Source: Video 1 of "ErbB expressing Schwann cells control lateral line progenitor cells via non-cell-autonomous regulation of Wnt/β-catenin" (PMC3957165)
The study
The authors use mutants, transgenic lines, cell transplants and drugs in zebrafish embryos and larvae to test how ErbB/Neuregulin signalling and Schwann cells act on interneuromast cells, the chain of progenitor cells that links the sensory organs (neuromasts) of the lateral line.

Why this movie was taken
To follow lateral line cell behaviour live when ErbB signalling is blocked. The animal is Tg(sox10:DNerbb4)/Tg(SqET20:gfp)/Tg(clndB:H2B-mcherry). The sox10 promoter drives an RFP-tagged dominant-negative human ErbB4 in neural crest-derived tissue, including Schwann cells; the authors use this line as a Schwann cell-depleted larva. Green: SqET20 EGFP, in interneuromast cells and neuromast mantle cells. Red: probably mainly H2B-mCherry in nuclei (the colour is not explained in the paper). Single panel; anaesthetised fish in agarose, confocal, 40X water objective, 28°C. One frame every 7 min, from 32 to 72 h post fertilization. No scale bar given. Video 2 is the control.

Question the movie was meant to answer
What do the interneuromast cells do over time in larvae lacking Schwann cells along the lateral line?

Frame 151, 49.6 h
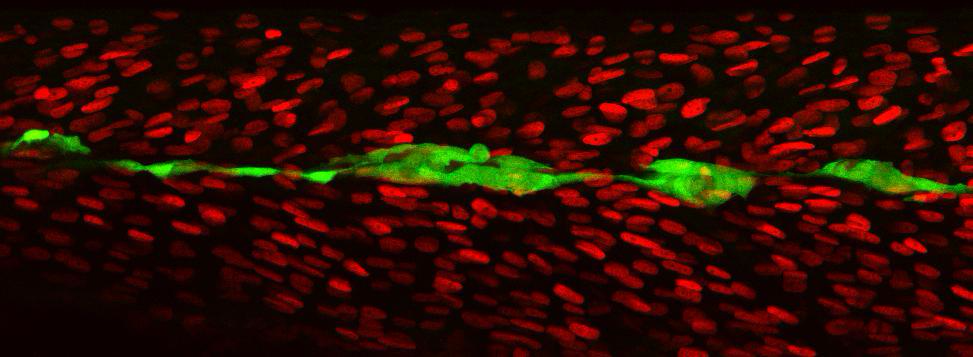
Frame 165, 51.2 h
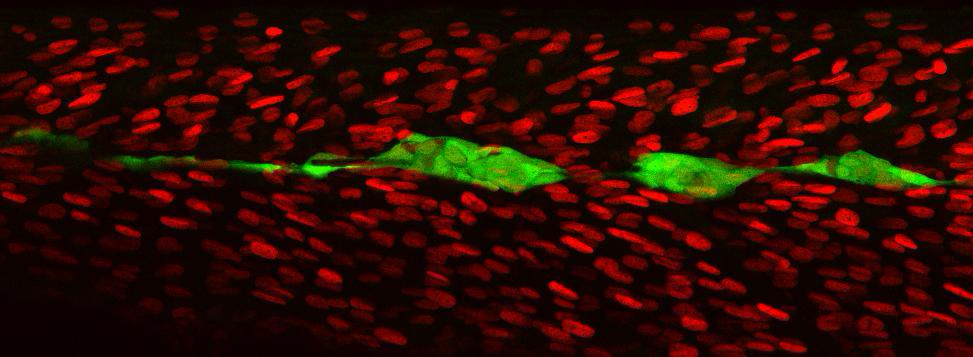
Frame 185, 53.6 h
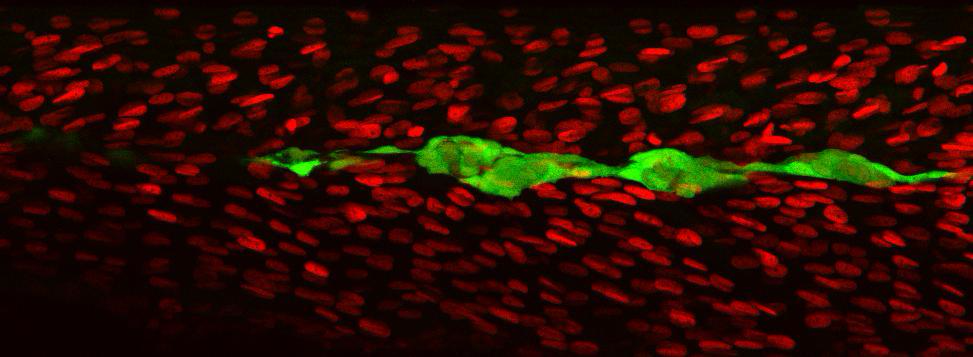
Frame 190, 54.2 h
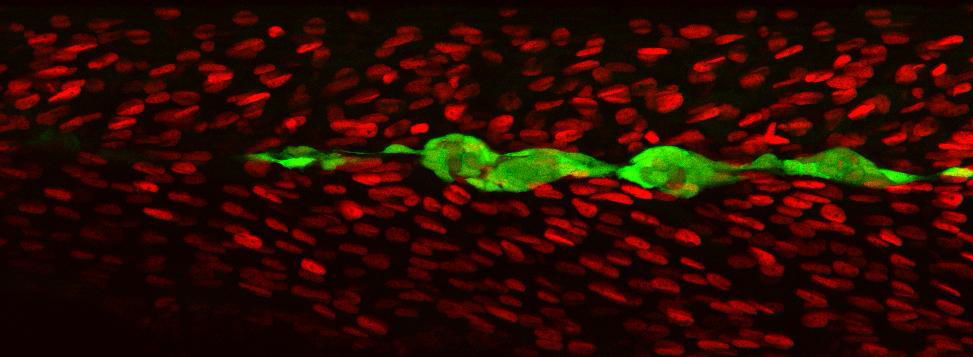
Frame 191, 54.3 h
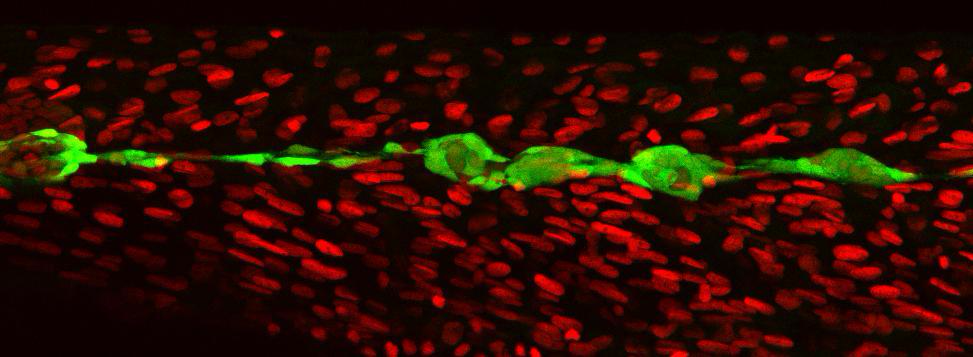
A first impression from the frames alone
One group moves tailward, reconnects with its neighbour, then splits into two organs. The largest group's headward end moves tailward past surrounding nuclei, its bridge to the next group breaks by 51.2 h and reforms by 53.6 h, and a notch then divides the group into two bodies that are discrete by 60.3 h. Organ number is therefore not fixed when clusters first appear. A size limit or competition between two internal foci could drive the split (inference).

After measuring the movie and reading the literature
Two sensory-organ clusters press together, then part
In one zebrafish larva lacking Schwann cells along the lateral line, what looked like one cell group splitting into two sense organs had already been two neighbouring clusters hours earlier; they pressed together, and for over an hour no border could be measured, before they came apart as two.

What speaks against my reading comes first: at closest contact, in all 8 frames measured from 164 to 174, no border between the two lobes could be measured. A true but temporary fusion is therefore not excluded. This is one event, in one of three neighbouring pairs, in one larva.

Without Schwann cells, interneuromast cells multiply, clump and make extra organs. The first reader saw the largest clump move tailward, lose and regain its link to the next, and split into two organs, and concluded that organ number is not fixed when clusters first appear.

The movement is real. With the drift of surrounding nuclei removed, the headward lobe travels about 100 px tailward between frames 134 and 208 while the third body stays at 712-723 px. The link to the third body thins almost to background, but a faint thread remains and solid contact returns by frame 178. A complete break is not shown.

The idea of one group splitting does not hold. At 42.7 h there were already two bodies about 120 px apart with almost no green between them, and at frame 138 two lobes and a notch are still plain. The lobes then close to 48-73 px, depending on the method, and later settle 94-102 px apart. A border can be measured at 158, 162-163 and 178-190. Optical flow over frames 134-190 kept 599 of 606 reliable points from the first lobe and 451 of 484 from the second on their own side, but these are pixels, and the method favours that answer. Some border cells may have changed sides. Two bodies entered and two organs left, so this event is no evidence that organ number changed.

Part of the parting falls at an acquisition change, frames 190/191, where nuclear-image correlation drops from 0.98 to 0.77 and 0.54. The seam and notch are visible before it. The only other movie is a control without clusters.

The cause of parting is untested. The second lobe moves tailward after regaining contact with the third body; only that order is seen. Nothing here tests a size limit.

The source paper reports four organs and cells moving in and out of them. Its still images include a long clump with two arrowheads and two touching organs in larvae of this line, which fit closely placed clusters but give no sequence. In the migrating primordium, rosettes are known to fuse and split as leading and trailing cells change speed. What is left as new is one similar event between interneuromast clusters.

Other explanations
1. True fusion and mixing, then fission into two organs: about 0.2. For: single hump and no measurable border at 164-174. Against: two bodies from 42.7 h; the flow result. Needs dense 3D nuclear tracking, which this projection does not allow.
2. Overlap in projection, lobes passing at different depths: about 0.13. For: flat projection, oblique border. Against: the lobes are joined by strands. Cannot be tested without the z-stack.
3. Tissue drift: about 0.02; excluded by drift correction and the static third body.
Cause of parting, all untested: independent rounding of two rosettes about 0.45; pull through the second-third bridge, solid again at about 52.8 h before the second lobe moves tailward, about 0.3 (order only, and the move straddles the 190/191 change); size limit or competing foci about 0.1.

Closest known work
Nearest: PMC13405218 (opened; preprint PMC12190344 seen in search only). In the migrating zebrafish primordium, slowing leading cells fuses rosettes and slowing trailing cells splits them; its modelling passage says a fused rosette splitting again had been seen in vivo. Same: lateral line clusters join and part with relative movement. Differs: primordium, experimental perturbation, apical constrictions marked. Left as new: one such join-and-part event between interneuromast clusters in a Schwann-depleted larva, without a rosette marker.
PMC5312036 (opened): medaka secondary neuromasts form by coalescence of interneuromast cells and cells from primary organs; neuromast fission or stitching in late larvae and young adults is listed as known. No collide-and-part event in the passages read.
PMC4823859 (opened): interneuromast cells accumulate and form a neuromast after ablation; no cluster splitting in the passages read.
PMC9285731 (opened): clusters become neuromasts after fin amputation; no merging or splitting in the passages read.

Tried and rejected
The line-based seam test and the minimum-cost cut do not show a continuous border; the cut loses it at 140-152 and 164-174. Optical flow gives side-keeping but is biased against mixing and lost many lobe-1 points. Gaussian fits at 170-190 misassign overlapping lobes. Following red-bright nuclei by eye failed: the one near x=520 dims after about frame 160 and cannot be linked across 191. Whole-image drift was replaced by bands above and below the line, which differ by about 4 px over 134-185. Seven searches gave no report of splitting intercalary clusters.

